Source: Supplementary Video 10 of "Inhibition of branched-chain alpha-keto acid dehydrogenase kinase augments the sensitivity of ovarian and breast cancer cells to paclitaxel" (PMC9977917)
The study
The authors block BCKDK, a mitochondrial kinase that restrains the breakdown of branched-chain amino acids, in ovarian and breast cancer cell lines, and test how the cells respond to paclitaxel, a drug that acts on microtubules.

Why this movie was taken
It is one of several example videos used to classify the behaviour of individual cells. The cells are MDA-MB-468 breast cancer cells in a 96-well plate, given paclitaxel (9.5 nM) and the BCKDK inhibitor DCBC (100 µM). This line was chosen because its cells lie flat in interphase, so rounding in mitosis is easy to see. Single grey-scale panel from a CELLCYTE microscope; no fluorescent marker is mentioned. The methods say DCBC was added 48 h before paclitaxel, then images were taken every 17 min for 24 h. One second of video is stated to be 8.5 min of real time. No clock or scale bar is visible in the frames supplied.

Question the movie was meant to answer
How do the shape and fate of individual cells change over time under the two drugs together?

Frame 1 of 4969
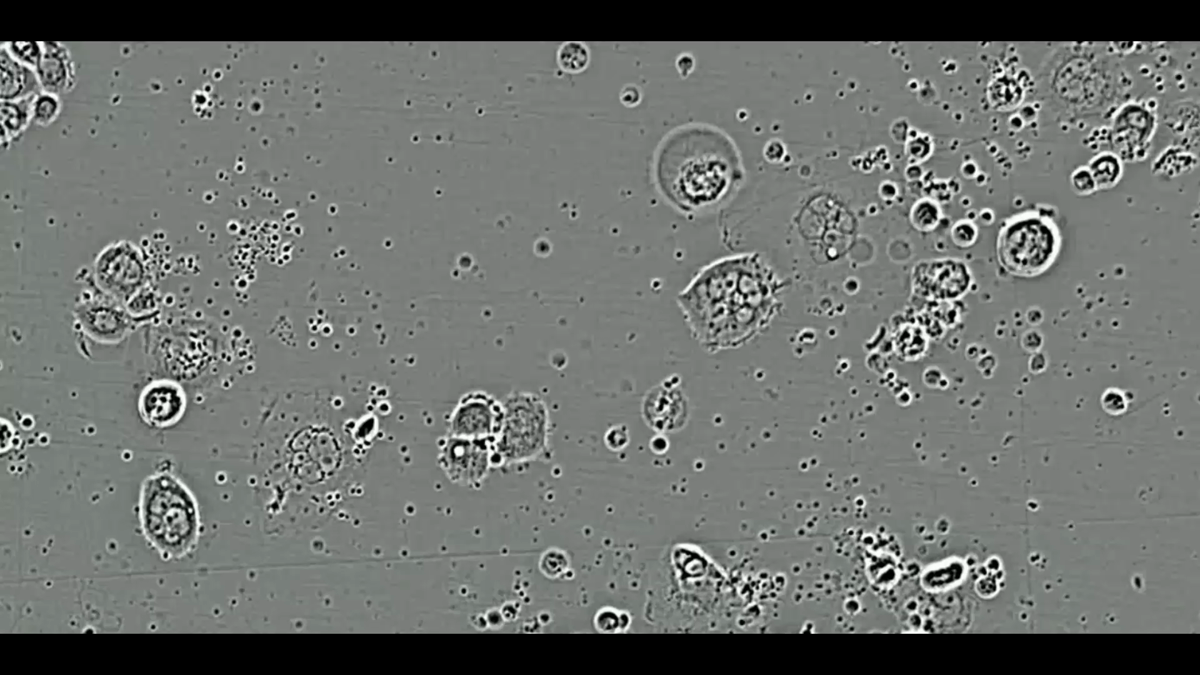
MDA-MB-468 breast cancer cells normally spread flat in interphase, held out by adhesions and the cytoskeleton, then round up to build a mitotic spindle and flatten again as two daughters. Paclitaxel stabilises microtubules. In other work, low nanomolar doses disturb the spindle, so cells delay under the spindle checkpoint, missegregate chromosomes, slip out undivided or die. BCKDK normally phosphorylates and restrains the BCKDH complex in mitochondria, so DCBC should release branched-chain amino acid breakdown. The movie asks what becomes of single cells when both are hit.

The population is already sparse and damaged. Some cells remain spread and attached, including a broad, angular cell near the centre whose interior is crowded with rounded compartments; these could be nuclear lobes, micronuclei or vacuoles, and without a DNA marker I cannot separate them. Other cells are round with bright rims, as the large one among the debris shows. Rounding fits mitosis, but its coarse contents and small attached bleb fit early death equally well. Clusters of vesicle-sized bodies surround several cells and are probably apoptotic fragments. Because DCBC was given 48 h before paclitaxel, much of this loss may predate the movie, though one frame cannot apportion it between the drugs.

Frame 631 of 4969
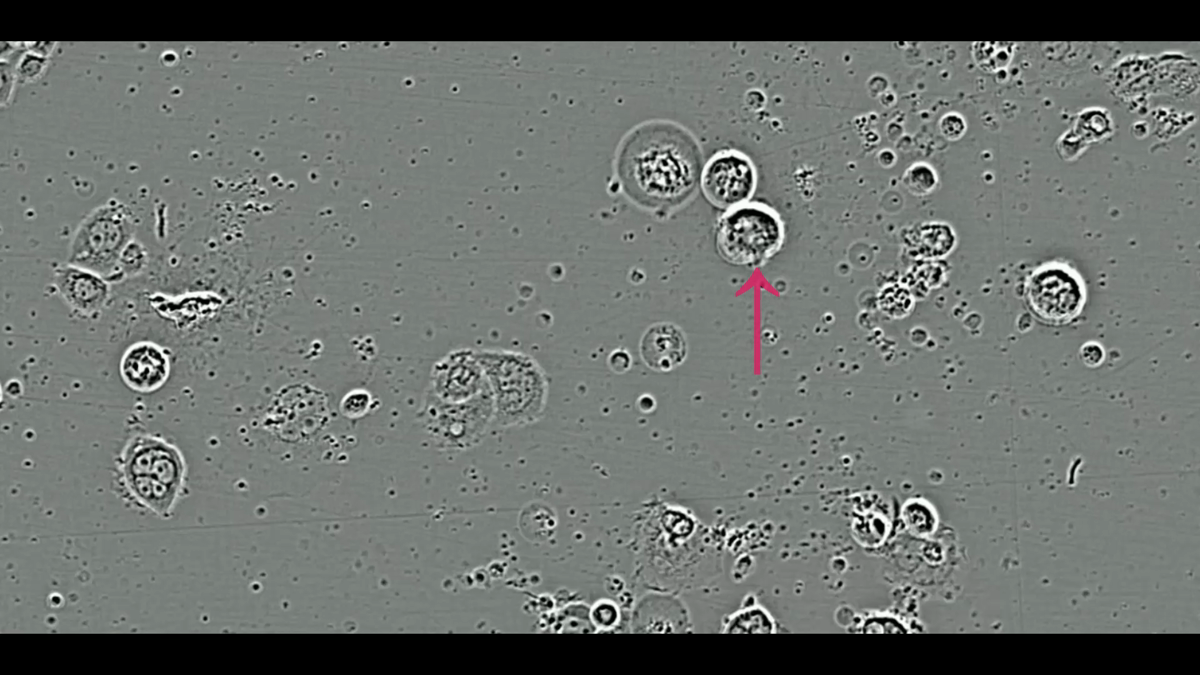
The spread central cell has pulled in its edges and is now, most likely, the arrowed sphere; an earlier arrow lay nearer its faint flat neighbour, so I follow it by position and by its larger size. It stayed angular for about 2.5 h (if the movie spans 24 h), then rounded within one 17-min interval, smoothly and without blebs. That fits mitotic entry, when adhesions release and the cortex stiffens, but apoptotic detachment is also possible. Before rounding it kept several compartments, some with dark, nucleolus-like spots, which favours a multilobed or micronucleated nucleus from an earlier failed mitosis over vacuoles.

The flat neighbour, also with several compartments, took another route. It broke into blebs within about 17 min, crumpled, left a smear on the substrate, and by about 2 h was a smooth, coarsely granular sphere. Blebbing suggests strong actomyosin contraction, so this rounding need not be mitosis. Farther off, another flat cell broke into blebs and collapsed into a crumpled remnant, probably dying directly from interphase.

The large round cell briefly became lemon-shaped, then rounded again without dividing, so it was probably still alive, and arrested mitosis or weak attachment remains possible.

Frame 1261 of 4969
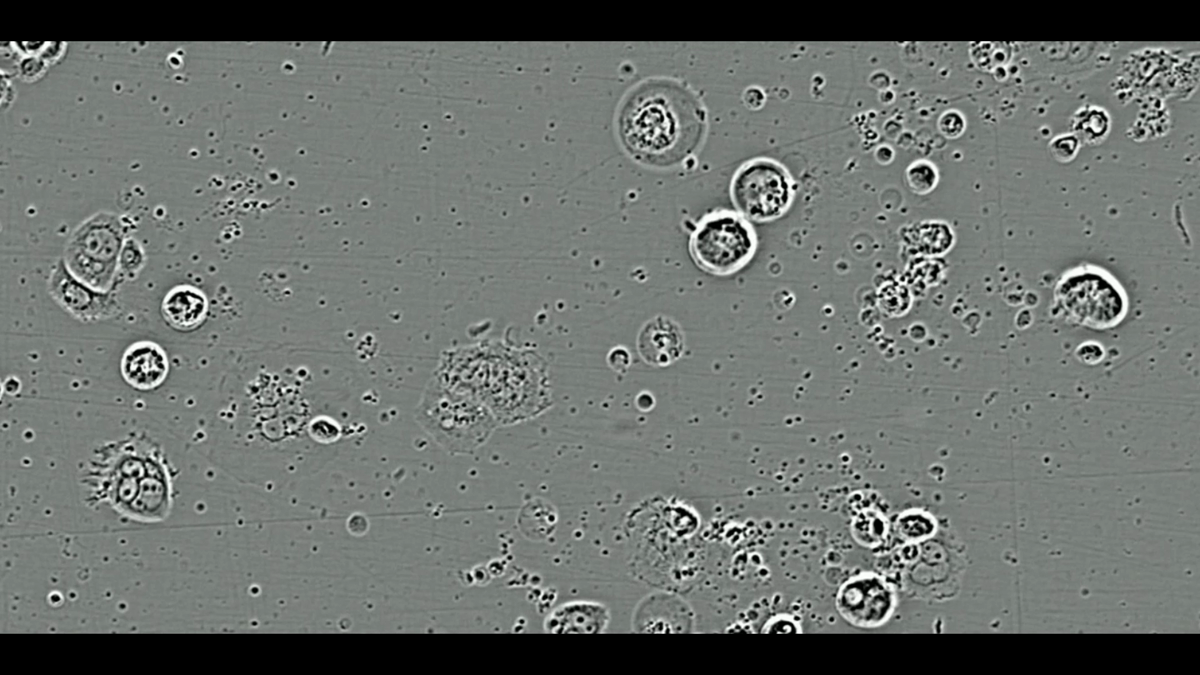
The arrowed cell stays round for roughly 3 h without a visible furrow or plate, which fits a prolonged checkpoint delay better than rapid apoptosis. Its rounded neighbour also fails to divide, and without a chromosome marker quiet detachment remains possible for both. The large sphere among the debris bends, then settles as an egg shape; its cortex is probably contracting unevenly, since no daughters form.

Two of the three attached flat cells below become one. Their shared border, crisp at about 3 h, disappears over the next half-hour to hour while the outer edge stays smooth and the third cell keeps its own border. A late failure of abscission between sisters, or fusion, would leave such a multinucleate cell; it stays spread with ruffling edges, so it is alive.

The crumpled remnant of the blebbed flat cell draws up into a smooth, coarsely granular sphere by about 4.5 h, as the arrowed cell's neighbour did. So a dying cell can become round without entering mitosis. At the field's lower edge, a spread cell turns into a beaded mass within about half an hour, as in apoptotic fragmentation.

One polygonal cell is still mobile: it stretches out a tail with retraction fibres, then contracts. Its several rounded compartments persist, supporting an abnormal nucleus.

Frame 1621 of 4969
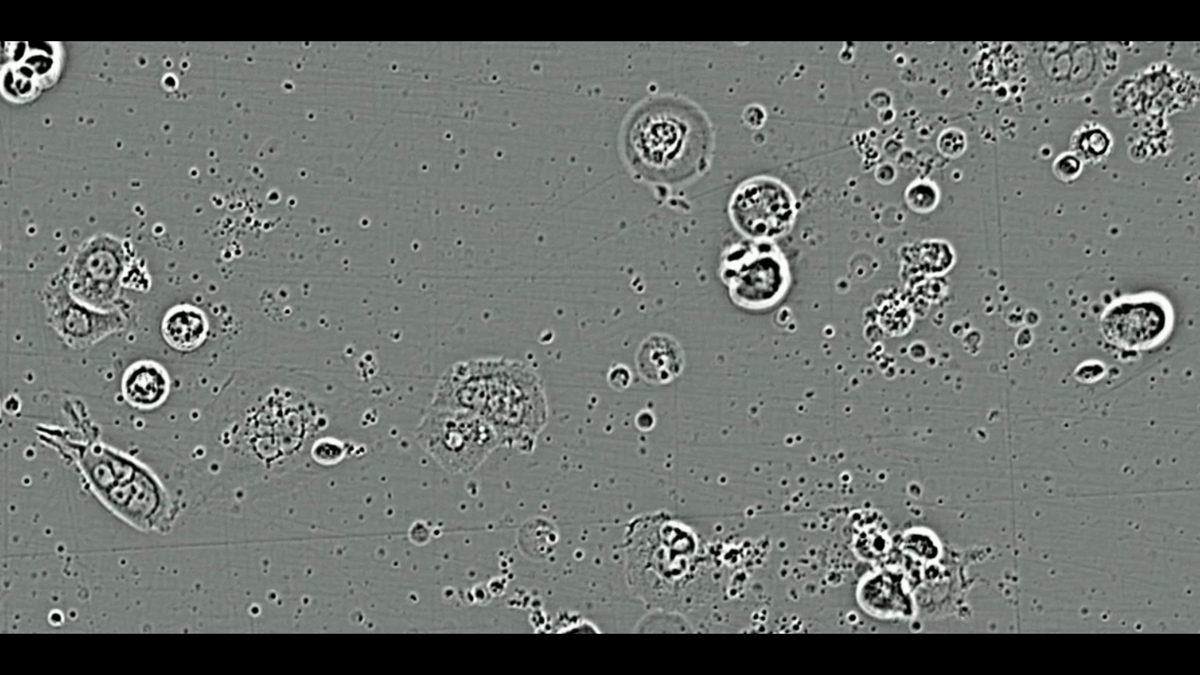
The lower of the two touching round cells has begun strong cortical blebbing after about 3.5 h as a smooth sphere. Small protrusions appear first on one side, then over roughly 1.5 h swell into several unequal lobes there, while the main body keeps a thick, bright rim and fine-grained contents. In other cells, caspase-activated ROCK1 drives such blebbing in apoptosis [PMC8087448], but mitotic exit can also provoke it, because the cortex is remodelled as cells prepare to cleave. No clean furrow has formed, so I cannot yet separate death from arrest and an abnormal division. Its partner stays smooth, but its interior resolves into discrete dark granules or vacuoles, so it is probably stressed rather than progressing toward anaphase.

A small cell beside the attached pair at the left crumbles within about 17 min, as in apoptosis, while the pair stays intact.

The polygonal cell elongates and drags out a forked tail, so its actin and adhesions still work despite its abnormal nucleus. The merged cell and its smaller attached partner stay spread, with ruffling edges and nucleolus-like spots, so losing their shared border did not kill them.

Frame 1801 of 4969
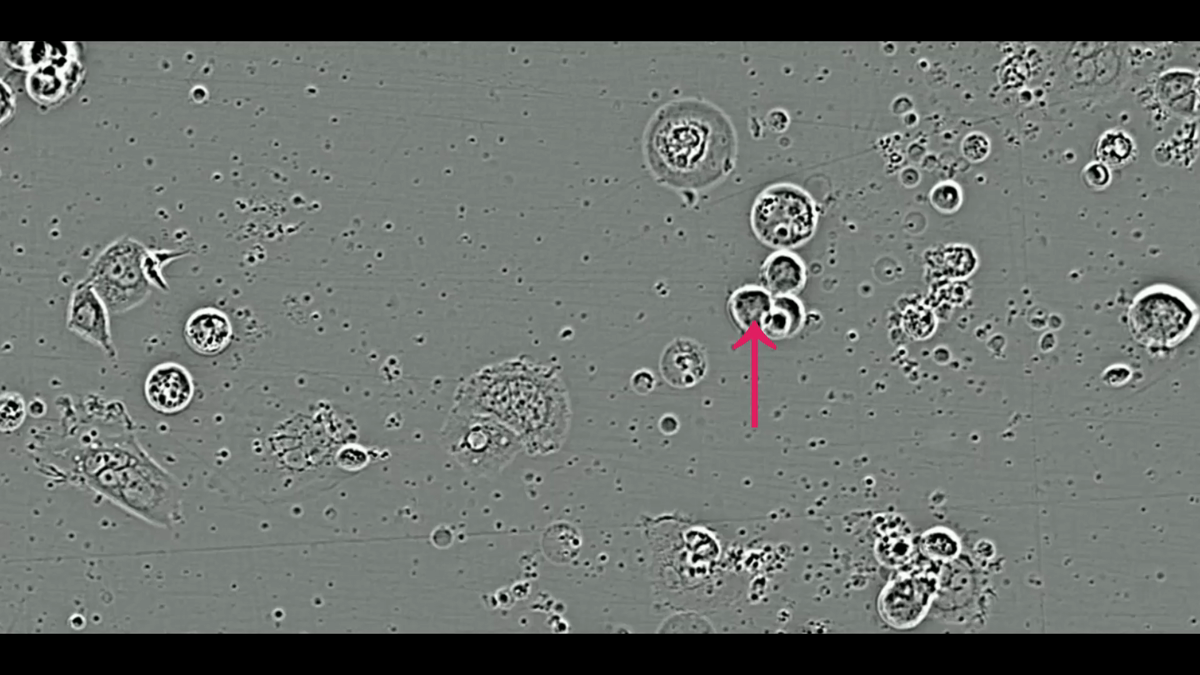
The lower of the two round cells has most likely attempted a multipolar division. Its whole cortex first breaks into a cluster of dark-cored lobes, then within about 17 min these resolve into three larger, smooth, unequal bodies that still touch; by the latest frame a small dark-cored body also lies against a crescent-shaped one, so the count is three or four. Apoptotic blebbing would more likely leave many small, dense fragments. In other work, low-dose paclitaxel produces multipolar spindles, and most multipolar divisions are tripolar [PMC10602348]. I cannot see chromosomes or confirm that the bodies have separated, so lobed apoptosis remains possible; respreading would favour daughters.

The neighbour above stays round, granular and undivided, so the two cells respond differently under the same drugs.

The polygonal cell stretches, then spreads a broad, ragged sheet beside its multilobed nucleus, and one of the attached pair contracts into a kite shape; both keep working adhesions and actin.

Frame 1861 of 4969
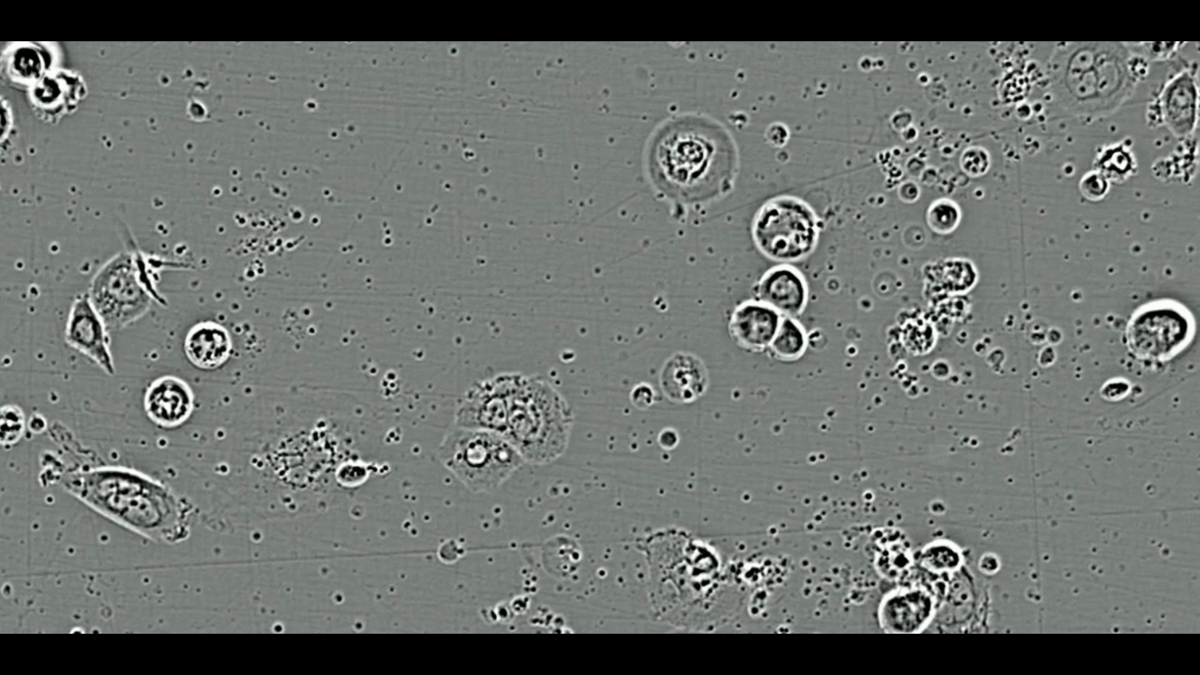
The lower cell's multipolar division now looks more secure. Within about 17 min its products have settled into three smooth, unequal bodies with crisp borders between them. The small dark-cored body and the crescent that held it are now a single wedge-shaped body, so my count of three or four becomes three; the small one probably fused back or was a bleb drawn in as the cortex relaxed, though it could also lie out of focus. Calm cortices and paler, granular centres suit daughters rebuilding interphase nuclei better than apoptotic bodies, which usually condense further. None has respread, so their survival is unknown, and three unequal daughters would probably carry unbalanced chromosome sets.

The undivided neighbour above remains round and vacuolated.

The polygonal cell retracts its ragged sheet into a compact spindle that trails attached remnants, so its actomyosin can still contract. A flat cell near the upper edge, now wholly in the field, shows several nuclear outlines with nucleolus-like spots, so it is another multilobed or multinucleate survivor. The small ragged body close by was already ragged and does not change, so it gives no sign of a new death.

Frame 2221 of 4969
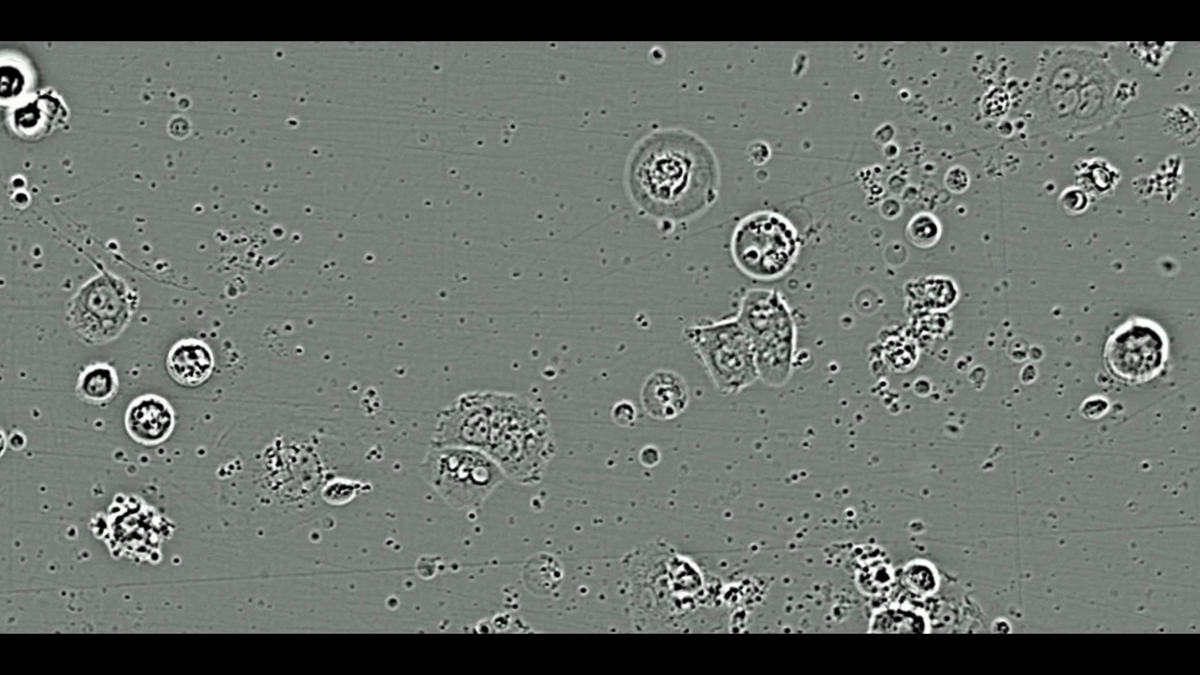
The lower cell's multipolar division is now well supported because its products are alive and respreading, but one of the splits did not last. For about 35 min the three bodies stay distinct while their edges soften; by about 50 min the upper and smallest ones have become one elongated cell, so cytokinesis between them probably failed and the furrow regressed. My count of three daughters therefore becomes two. In another human cell line, only about a third of tripolar divisions gave three daughters; many failed partly and gave two [PMC10602348]. Both then flatten, regaining adhesions, and the elongated one appears to hold two nuclear regions, as expected if it inherited two chromosome masses. The cell has thus left mitosis alive but probably aneuploid.

Its upper neighbour, round for more than 8 h, remains undivided and vacuolated.

The migrating cell with the multilobed nucleus spreads at both ends, then becomes a mass of blebs within about 17 min, consistent with apoptosis directly from interphase. The kite-shaped cell rounds up beside its flat partner, entering mitosis or detaching to die.

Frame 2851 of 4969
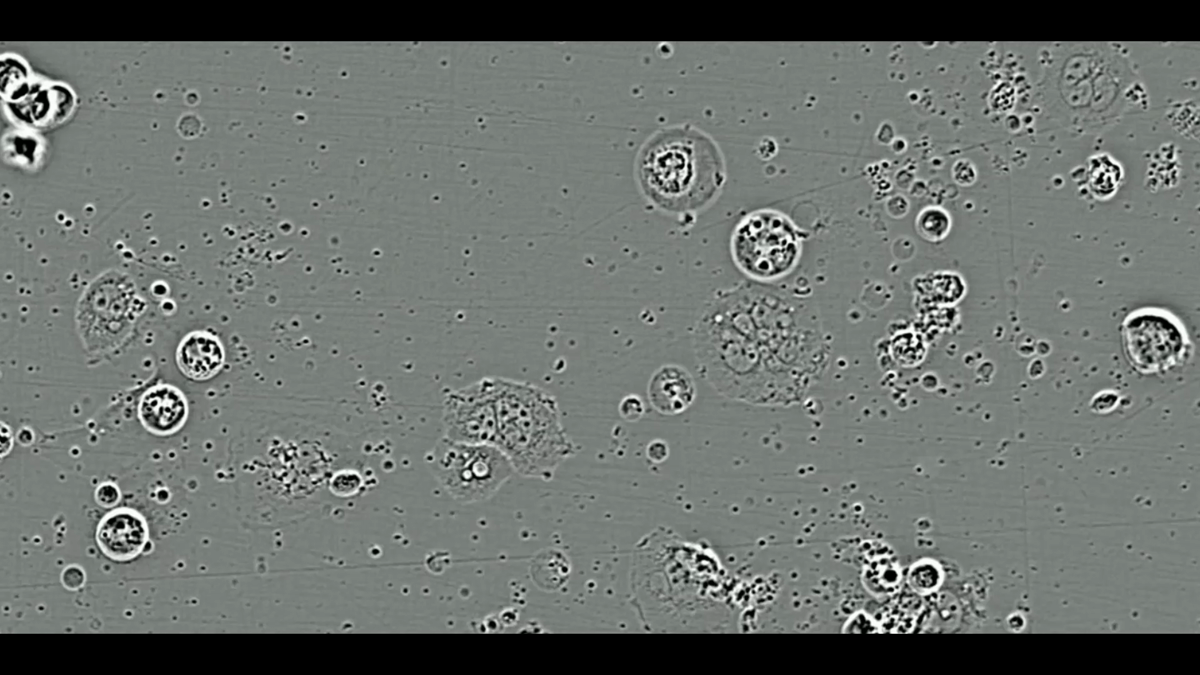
The arrowed cell ends its division attempt as one multinucleate cell, so my count of two daughters now falls to one. For about 2 h the two respread side by side with a clear border and rounded nuclei; then, within roughly half an hour, that border disappears from one end to the other, leaving one broad, flat sheet with several nuclear outlines of unequal size. Probably abscission never finished, perhaps because trapped chromatin or a disturbed midzone held an open bridge, though cell fusion is possible. The cell survives, likely polyploid with several nuclei.

The small rounded former kite cell flattens again undivided within about 1 h, so it was not dying; transient contraction or a brief mitosis ended by slippage are both possible. It later sends out a fan and then a long process, moving toward a round neighbour.

The blebbing migratory cell sheds small bodies and becomes a smooth, granular sphere within about 1 h. It is the third flat cell here to bleb, crumple and then round up, after the arrowed cell's neighbour and the crumpled cell at the left. That neighbour, round for about 11 h and full of vacuoles, is therefore more likely dying than arrested in mitosis.

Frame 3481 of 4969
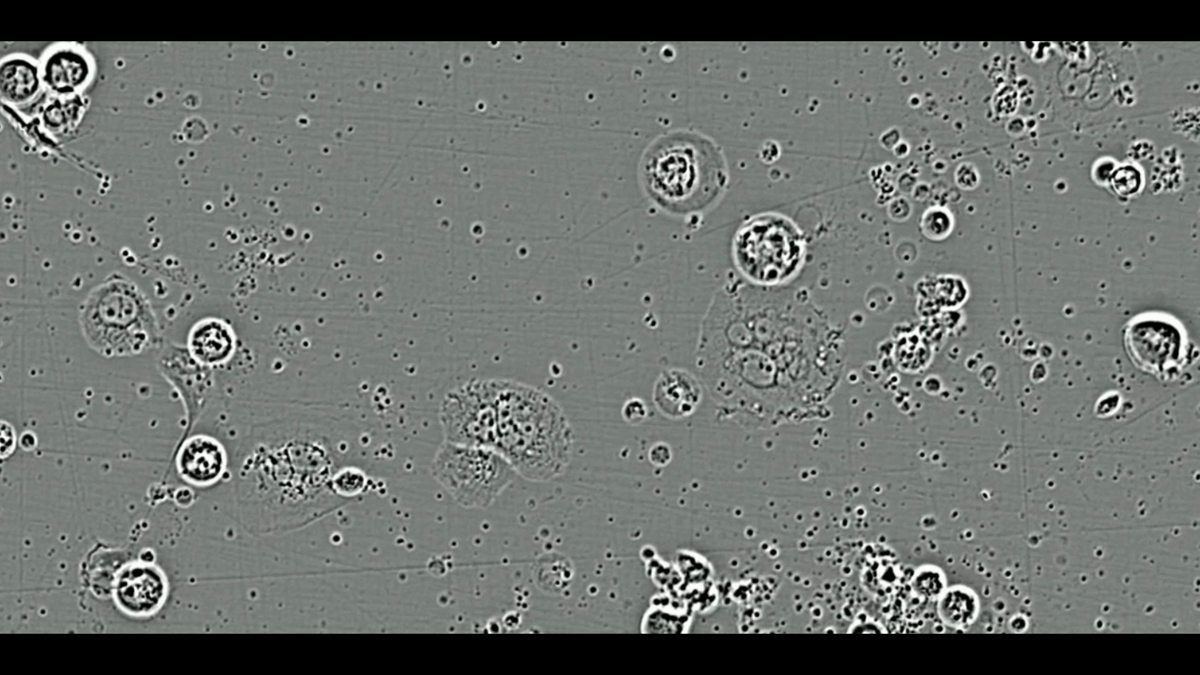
The arrowed cell remains viable as one multinucleate sheet for another 3 h, with several nuclear outlines, dark nucleolus-like spots and ruffling edges. No border has returned, so its failed division looks lasting; renewed cycling, senescence or later death remains open.

Two flat cells at the lower edge take different courses. One stays spread for about 50 min, then within about 17 min pulls inward on radiating retraction fibres and rounds without blebbing, as cells do on entering mitosis. Over the next 2 h it becomes a cluster of unequal lobes. Apoptosis is possible, but the arrowed cell lobed too before it divided, so respreading would decide. The second, with several nuclear outlines, breaks into blebs straight from the flat state within about 17 min, then gathers into a smooth sphere over about 1.5 h. It is the fourth cell to follow that sequence, which probably marks apoptosis from interphase.

At the left, the thin motile cell, formerly the kite, keeps reshaping between two round cells. The lower sphere moves with it while staying round, so it may be towed passively. The arrowed cell's upper neighbour is still round and coarsely vacuolated after about 14 h.

